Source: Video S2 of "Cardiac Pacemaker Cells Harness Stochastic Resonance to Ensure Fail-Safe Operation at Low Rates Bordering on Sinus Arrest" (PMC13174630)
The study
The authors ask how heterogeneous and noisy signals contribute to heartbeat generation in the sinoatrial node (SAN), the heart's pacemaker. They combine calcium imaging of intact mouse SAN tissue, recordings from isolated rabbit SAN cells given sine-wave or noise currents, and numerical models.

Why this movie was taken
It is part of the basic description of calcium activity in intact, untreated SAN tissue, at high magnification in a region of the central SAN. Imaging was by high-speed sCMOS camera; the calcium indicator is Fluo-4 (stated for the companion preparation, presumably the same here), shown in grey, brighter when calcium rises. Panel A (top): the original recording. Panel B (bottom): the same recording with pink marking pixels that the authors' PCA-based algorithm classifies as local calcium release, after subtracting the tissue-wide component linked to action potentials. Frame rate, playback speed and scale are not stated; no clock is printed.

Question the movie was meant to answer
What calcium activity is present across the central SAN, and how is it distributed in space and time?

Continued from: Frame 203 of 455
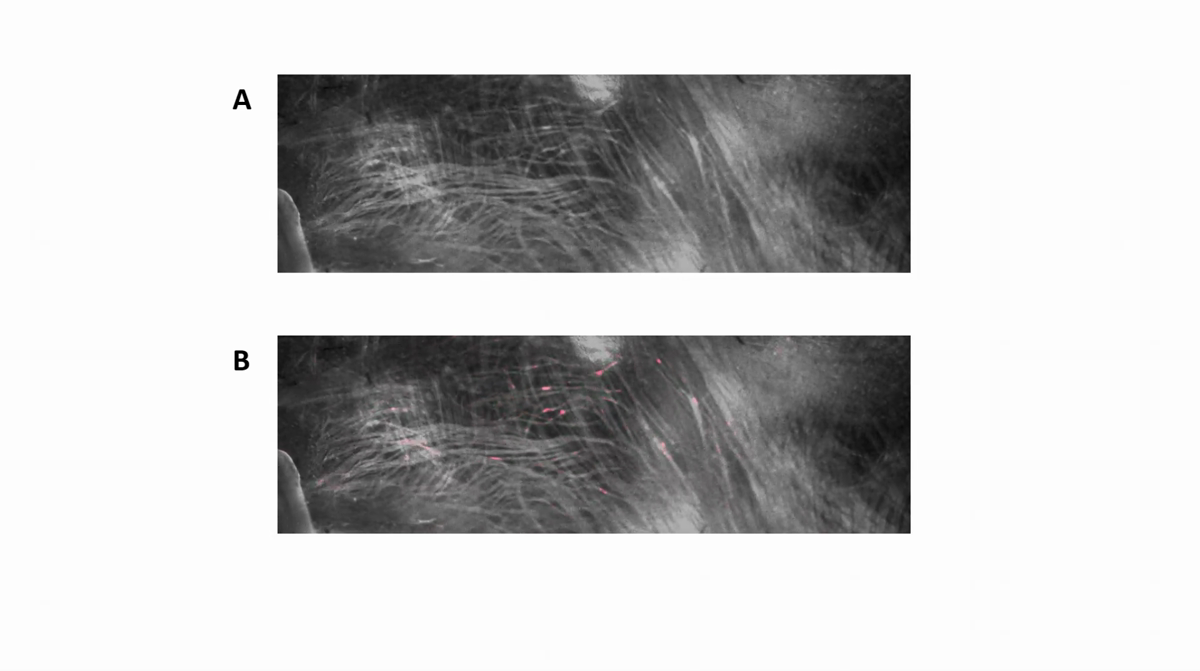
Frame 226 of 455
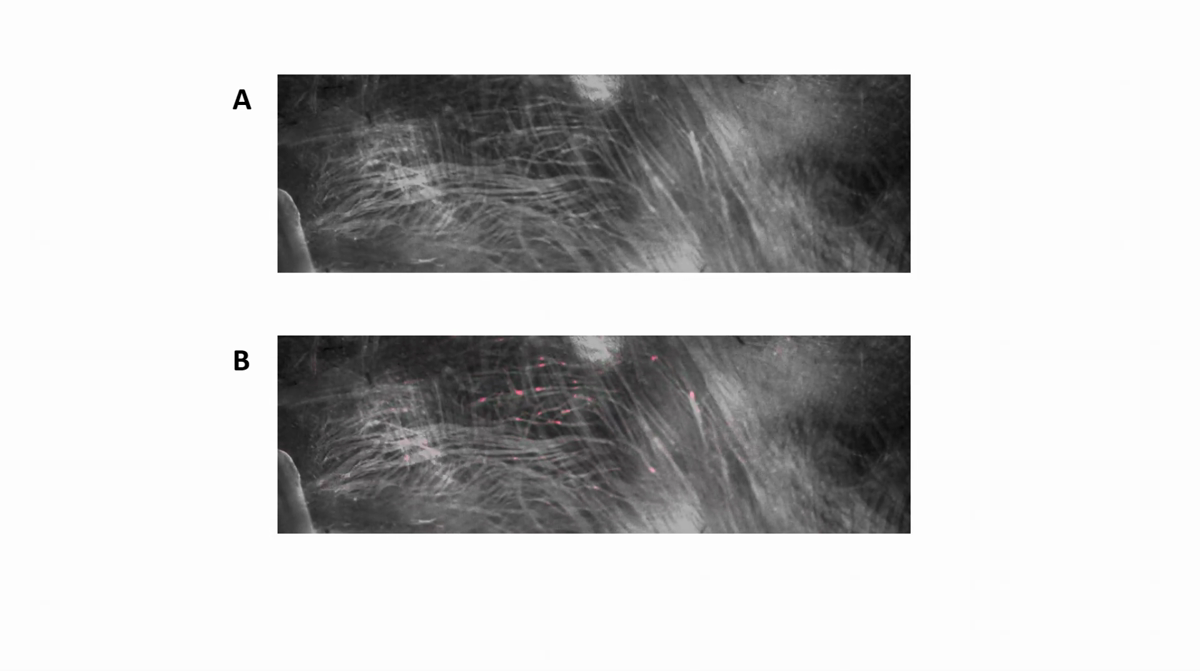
The pacemaker cells complete another beat and start the next after about 23 frames, again from the bundle's far end. Calcium fills the bundle, then excess gathers in its nearer half and spreads into the meshwork marks. The bundle sites mostly clear before the upstroke, while many meshwork sites last into it.

The meshwork site that stays marked through the first upstroke, the peak and most of the decline is the slow wave on the upper strand, which has been travelling for more than three beats. Late activation or slow clearance cannot explain a site that moves at constant pace and keeps its strength. Several meshwork sites brighten in the raw recording as the shared signal falls, showing fresh release before the upstroke.

The oblique strands also show both behaviours. The alternating patch takes its weak turn, and on its opposite turn a central group of bundle strands is marked. On another oblique strand farther along, a slow wave has begun to grow and move, unrelated to that alternation. Repeated release in one place and travelling release along a strand can therefore occur in neighbouring cells.

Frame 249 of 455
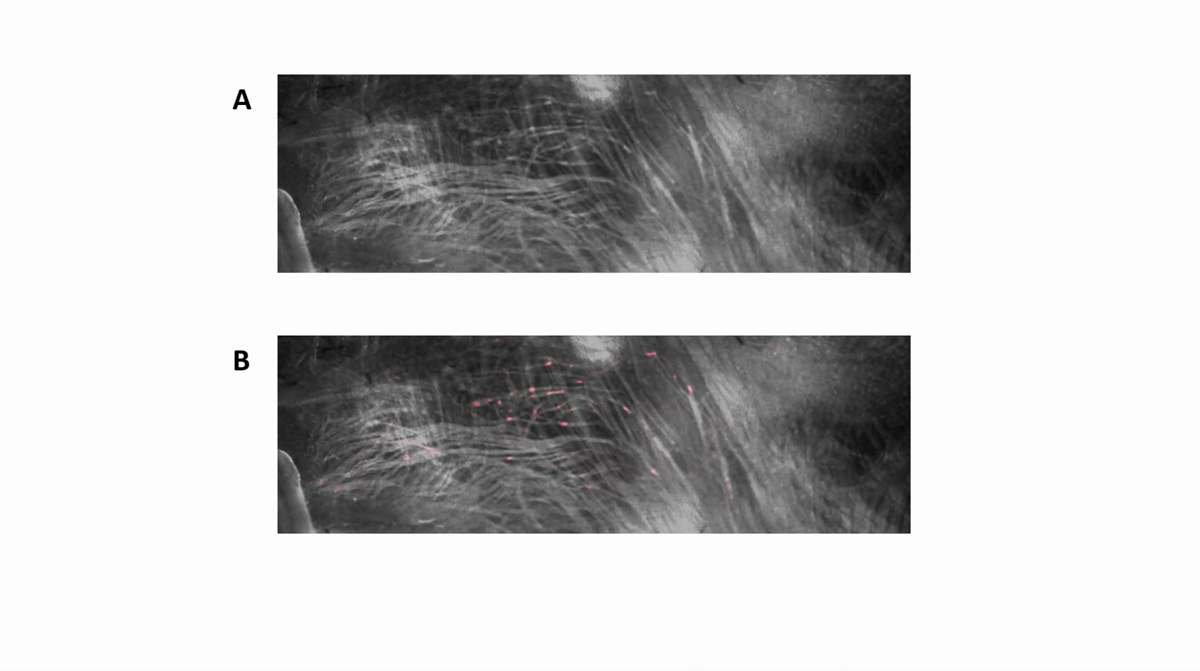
The pacemaker cells complete another beat after about 23 frames, and calcium excess in the meshwork carries across the whole cycle. Several sites, mainly in a row along one upper strand, stay marked through the first upstroke and peak, when most other excess disappears. They then enlarge or join into streaks as the transient falls and remain marked into the next rise. Slow waves explain much of this: the leading site on that strand has moved again, and more than a dozen others are now travelling through the meshwork and oblique tissue, in both directions.

The bundle keeps its usual order: its nearer half gains marks early in the decline and clears before the far end fires again. The alternating oblique patch takes its strong turn, persists late, then shrinks at the new upstroke, while the wave on the other oblique strand passes through the beat undisturbed.

The waves survive each action potential, so beat-triggered release in those strands is probably too small to empty the stores or leave the ryanodine receptors refractory. Such cells may be only weakly excited. The bundle's far end still brightens first, far from most waves, so they show no sign of triggering this beat.

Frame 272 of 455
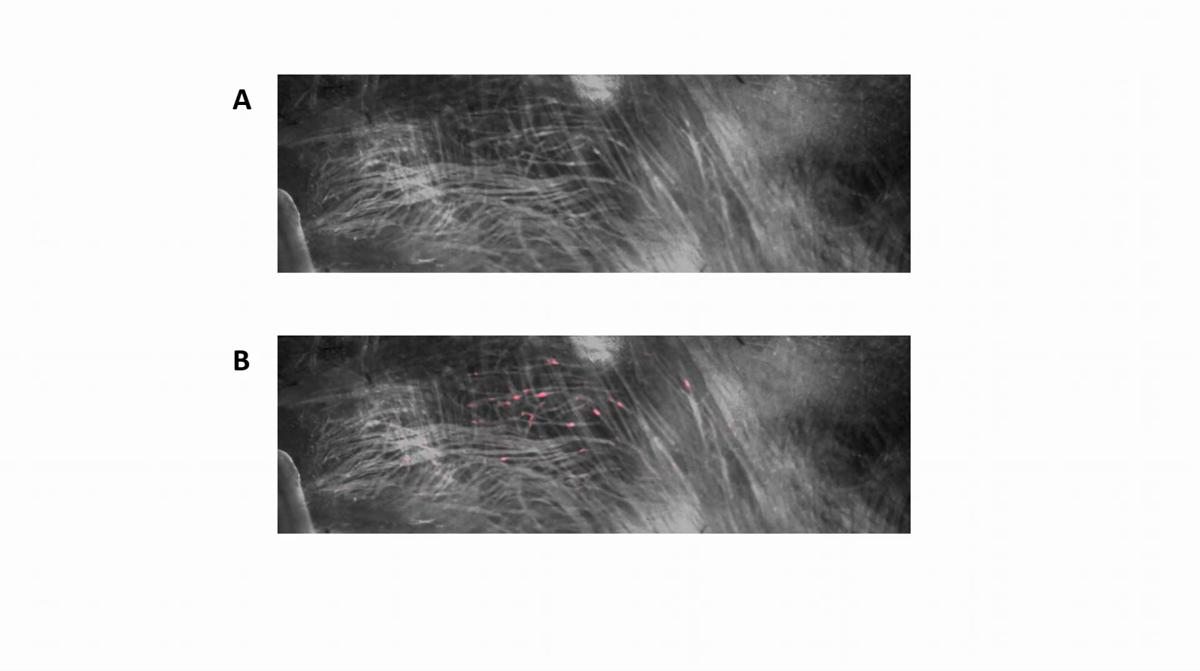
The bundle's pacemaker cells complete another beat after about 23 frames, while the meshwork holds local calcium for most of that cycle. Fluo-4 fills the bundle, excess appears abruptly in its nearer half as the transient falls, and nearly all of it clears before the far end fires again. Meshwork sites multiply in the same decline but outlast the bundle's, then thin in total as the new upstroke begins.

Thinning of the total hides local growth. The wave on the upper strand is near the end of its run and the row there loses its outer sites, while a neighbouring strand gains a spot that keeps brightening in the raw recording right up to the upstroke. That is release between beats, though nowhere near the end of the bundle that fires first. The alternating oblique patch is weak, as expected.

The waves probably run inside pacemaker cells, but other cells are possible. Other work describes glia and S100B-positive interstitial cells closely associated with the mouse pacemaker meshwork (PMC13419512), and Fluo-4 cannot tell them apart.

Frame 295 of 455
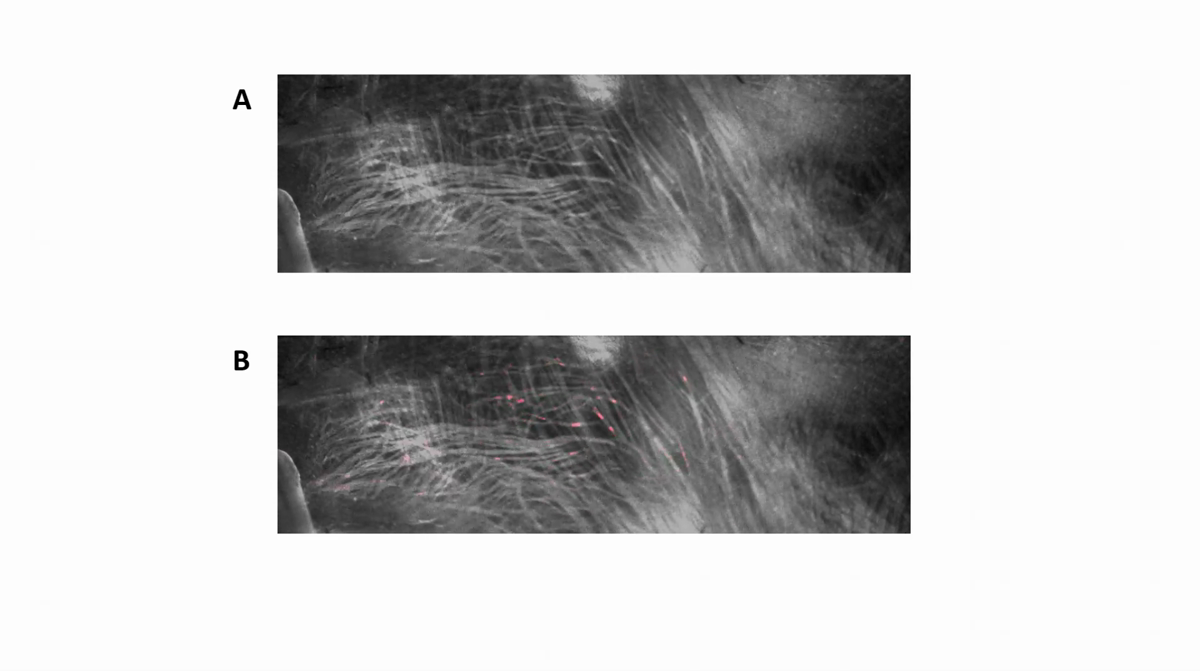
The pacemaker cells complete another beat after about 23 frames, and calcium excess passes through the tissue in stages. After the shared peak, the bundle's nearer half gains many marks at once. As these thin, the oblique patch takes its strong turn as a long streak, and a few frames later a strand beside it is marked too. Both are also bright in the raw recording and shrink only as the far end fires again.

This order suits late excitation of the oblique cells, but the streaks persist deep into the decline, so a prolonged transient contributes. Excess filling a long stretch of strand looks more like a whole cell relaxing slowly than one small ryanodine-receptor cluster firing, though the movie has no scale.

A row along a lower bundle strand again outlasts its neighbours, with a slow wave at its far-end side. In the meshwork, the streaks that lengthen near the oblique strands are two waves on one curved strand moving toward each other, while other sites weaken. The new upstroke again begins away from them.

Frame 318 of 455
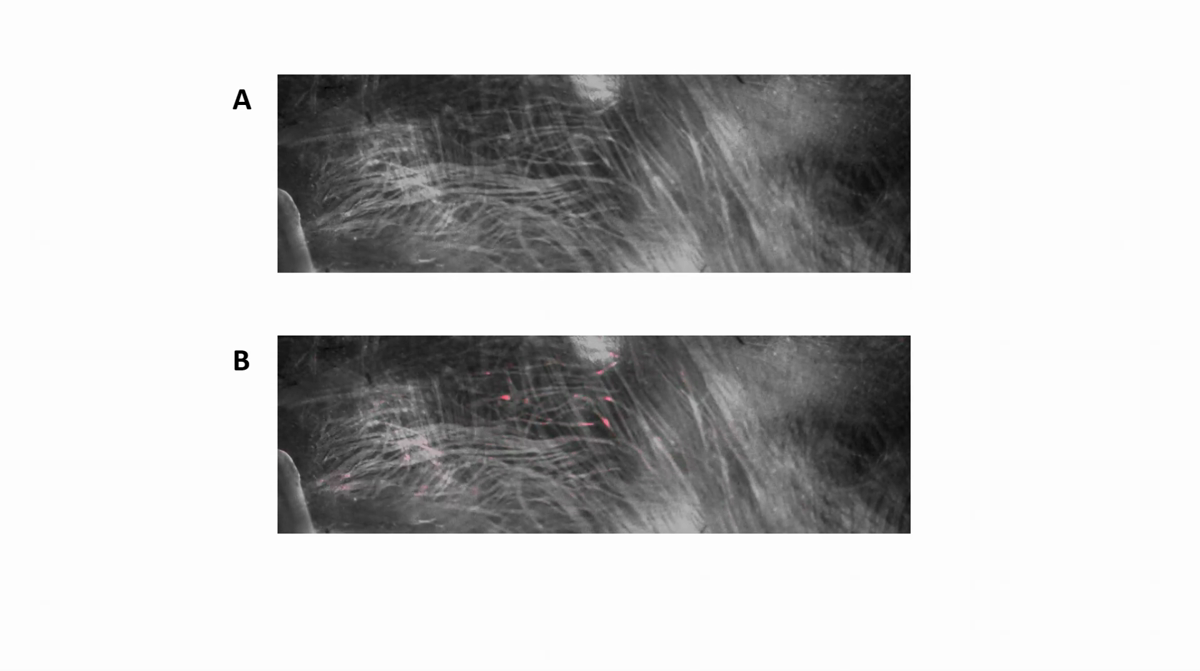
The pacemaker cells complete another beat after about 23 frames, and the oblique patch takes its weak turn, clearing calcium with little excess. Bundle and meshwork keep the usual order: most marks vanish at the peak, the bundle's nearer half gains a dense group as the transient falls, and that group thins before the far end brightens again. The oblique strands carry only small sites, so last time's long streaks do not reflect a fixed delay or permanently slow SERCA clearance. Those cells vary in how much calcium they release or how long the transient lasts.

In the meshwork, the two slow waves on the curved strand come together. Separate streaks during the decline, they join into one bright streak beside the oblique tissue, which shrinks at the new upstroke. Waves closing from opposite ends show that release can start at several points on one strand. A neighbouring pair of sites on the upper strand also stays marked through the peak and enlarges in place.

A streak beside the bright tissue patch returns, again five beats after its last appearance. Small far-end sites appear mid-decline, then fade. No wave reaches the end of the bundle that starts the new beat.

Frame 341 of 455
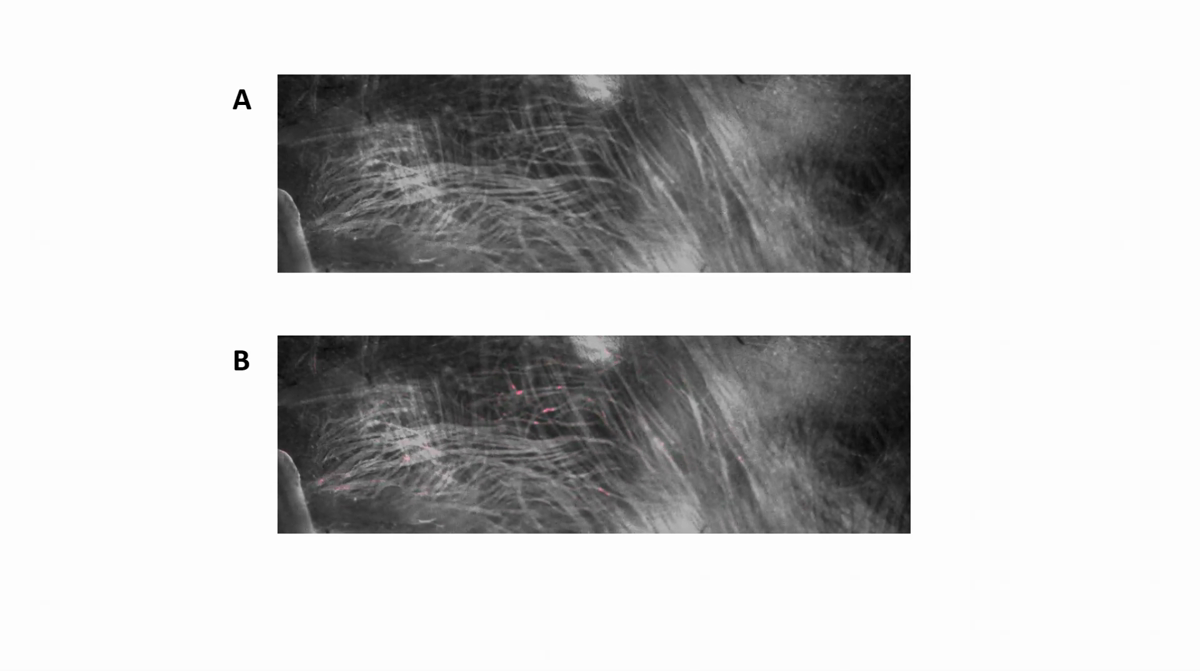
The pacemaker cells complete another beat after about 23 frames, and the oblique patch again holds calcium late after its weak turn, extending an alternation that has not missed a beat. The bundle's nearer half gains a dense group of marks as the transient falls, then loses most of them. The oblique streak builds alongside, outlasts that group and is also bright in the raw recording, then shrinks to a trace as the far end fires.

The meshwork passes its excess to different strands. The two waves that met beside the oblique strands die out where they joined, as regenerative waves should when each runs into the other's refractory zone. A diagonal streak and a more central site become prominent partway through the decline and survive into the new upstroke. Both brighten in the raw recording while the shared signal falls, which requires new calcium and favours ryanodine-receptor release over slow clearance. A new wave also starts on the upper meshwork strand, where two have run before.

None of these reaches the bundle's far end, so this upstroke again shows no sign of starting from them.

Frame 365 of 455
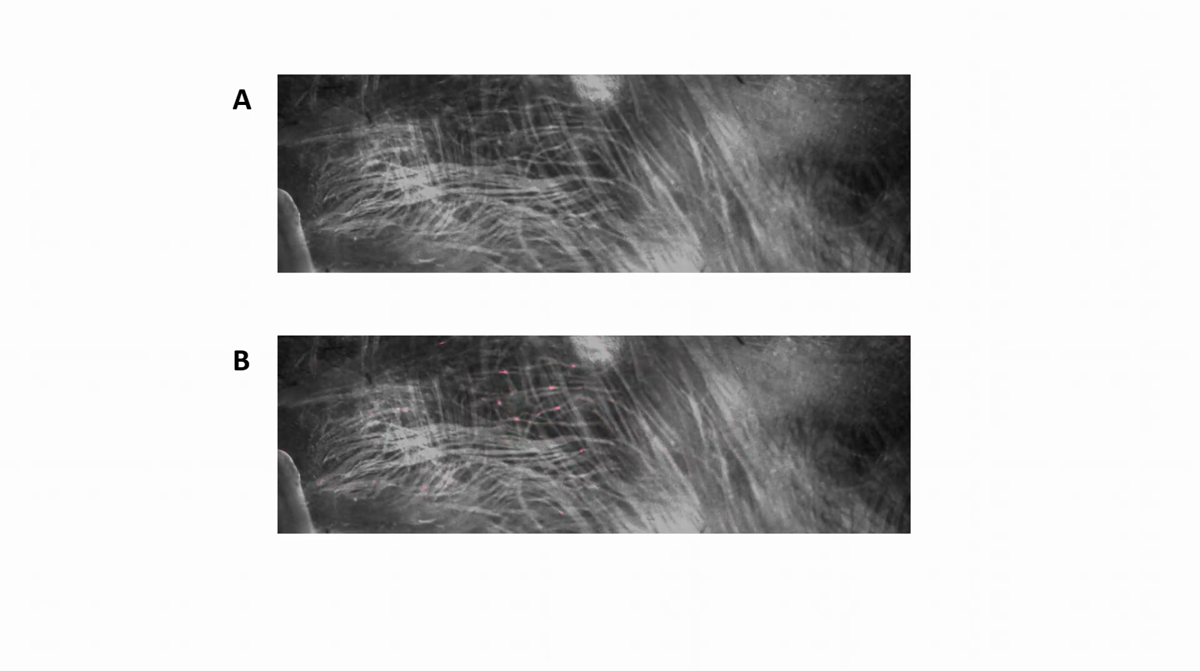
The bundle's pacemaker cells complete another beat on the same rhythm, while two meshwork sites hold excess calcium through almost all of it. The diagonal streak and the more central site stay marked through the peak and continue into the decline; in the raw recording they hold or gain calcium while the bundle begins to dim, then fall before the new upstroke. Calcium that keeps rising as the rest of the tissue clears points to prolonged or repeated ryanodine-receptor release. The upper-strand wave meanwhile advances by about its own length.

The bundle's nearer half gains its dense group early in the decline and clears, except for one lower strand that keeps a streak, also bright in the raw recording. Small far-end sites return mid-decline, as they did two beats ago, and one of them creeps along its strand.

The oblique strands carry only small sites this time, the weak turn of the patch. The central bundle strands take their marked turn, so the two regions stay out of step. Total meshwork marking thins before the new beat.

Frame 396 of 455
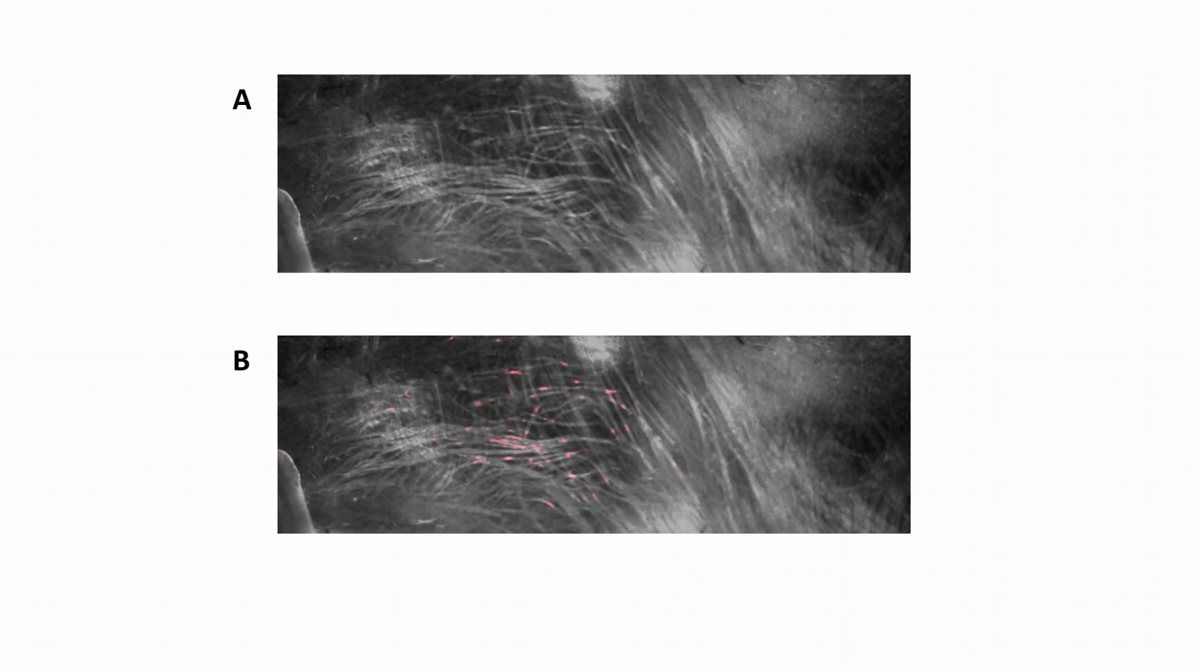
The pacemaker cells complete one beat and are clearing calcium from the next, about 23 frames on, and the oblique strand swings again. After its weak turn, a large patch is established there early in the decline. The patch is also bright in the raw recording, holds while the bundle dims, and disappears as the bundle's far end fires. At about the same phase of the present decline it is almost absent.

Strong and weak turns have followed each other in this patch through every beat so far. From other work, calcium release in atrial muscle cells recovers more slowly after a large transient than after a small one during alternation (PMC9067505). Here the strong release outlasts most of the cycle, so its store or ryanodine receptors may be unready for the next beat.

The bundle uses different strands in step with this: its excess lay nearer the oblique tissue last time and now clusters centrally, so delayed excitation alone does not set its map. The upper-strand wave and others continue through the upstroke, while total meshwork marking dwindles beforehand, so again nothing shows the waves triggering the beat.

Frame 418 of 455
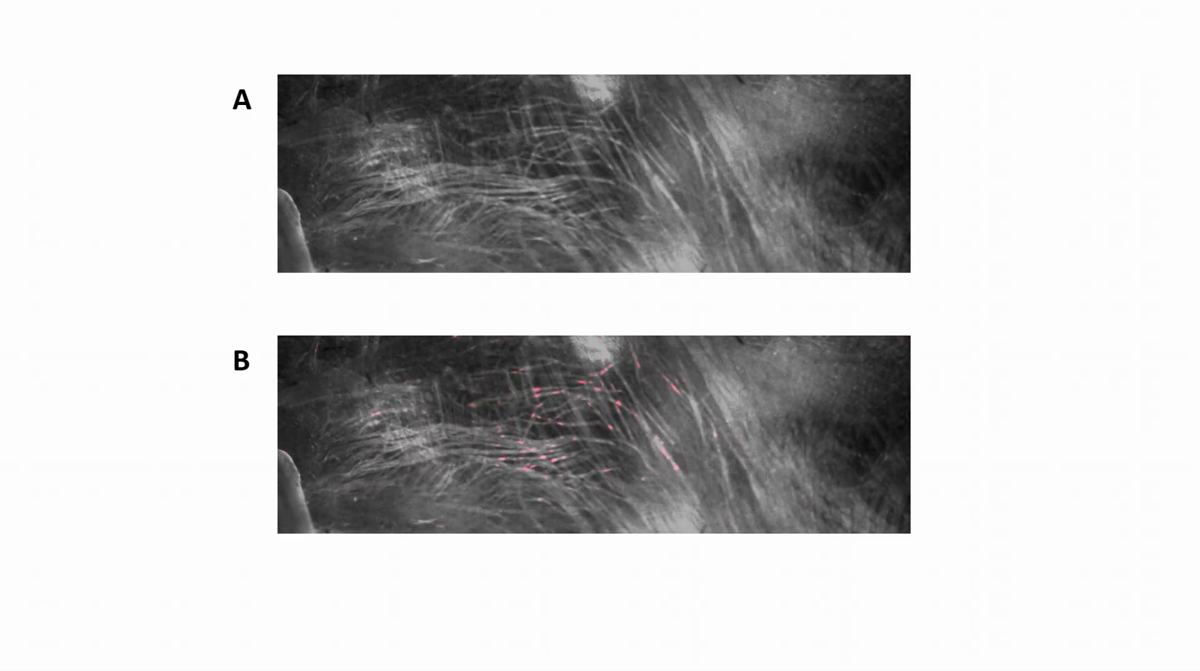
The pacemaker cells finish clearing one beat and fire the next after about the same interval, and the oblique strands swing back to holding calcium. They stayed nearly clear through the rest of the previous decline, confirming that weak turn. Now, early in the new decline, several streaks appear there. The alternation thus gains another turn, although the streaks do not simply repeat the earlier large patch.

Before the upstroke, most bundle marks fade, but a site at the meshwork's edge near the oblique strands enlarges and one on a lower bundle strand persists. Both are slow waves: the edge site sets off along the curved strand, and the bundle site creeps toward the far end on a strand where earlier waves ran. Release between beats explains them better than residual calcium. The upstroke then begins at the bundle's far end, which gains a brief group of marks while the wave-bearing strands are still dim, so neither wave starts this beat. The meshwork-edge mark shrinks at the peak, while the bundle site persists smaller.

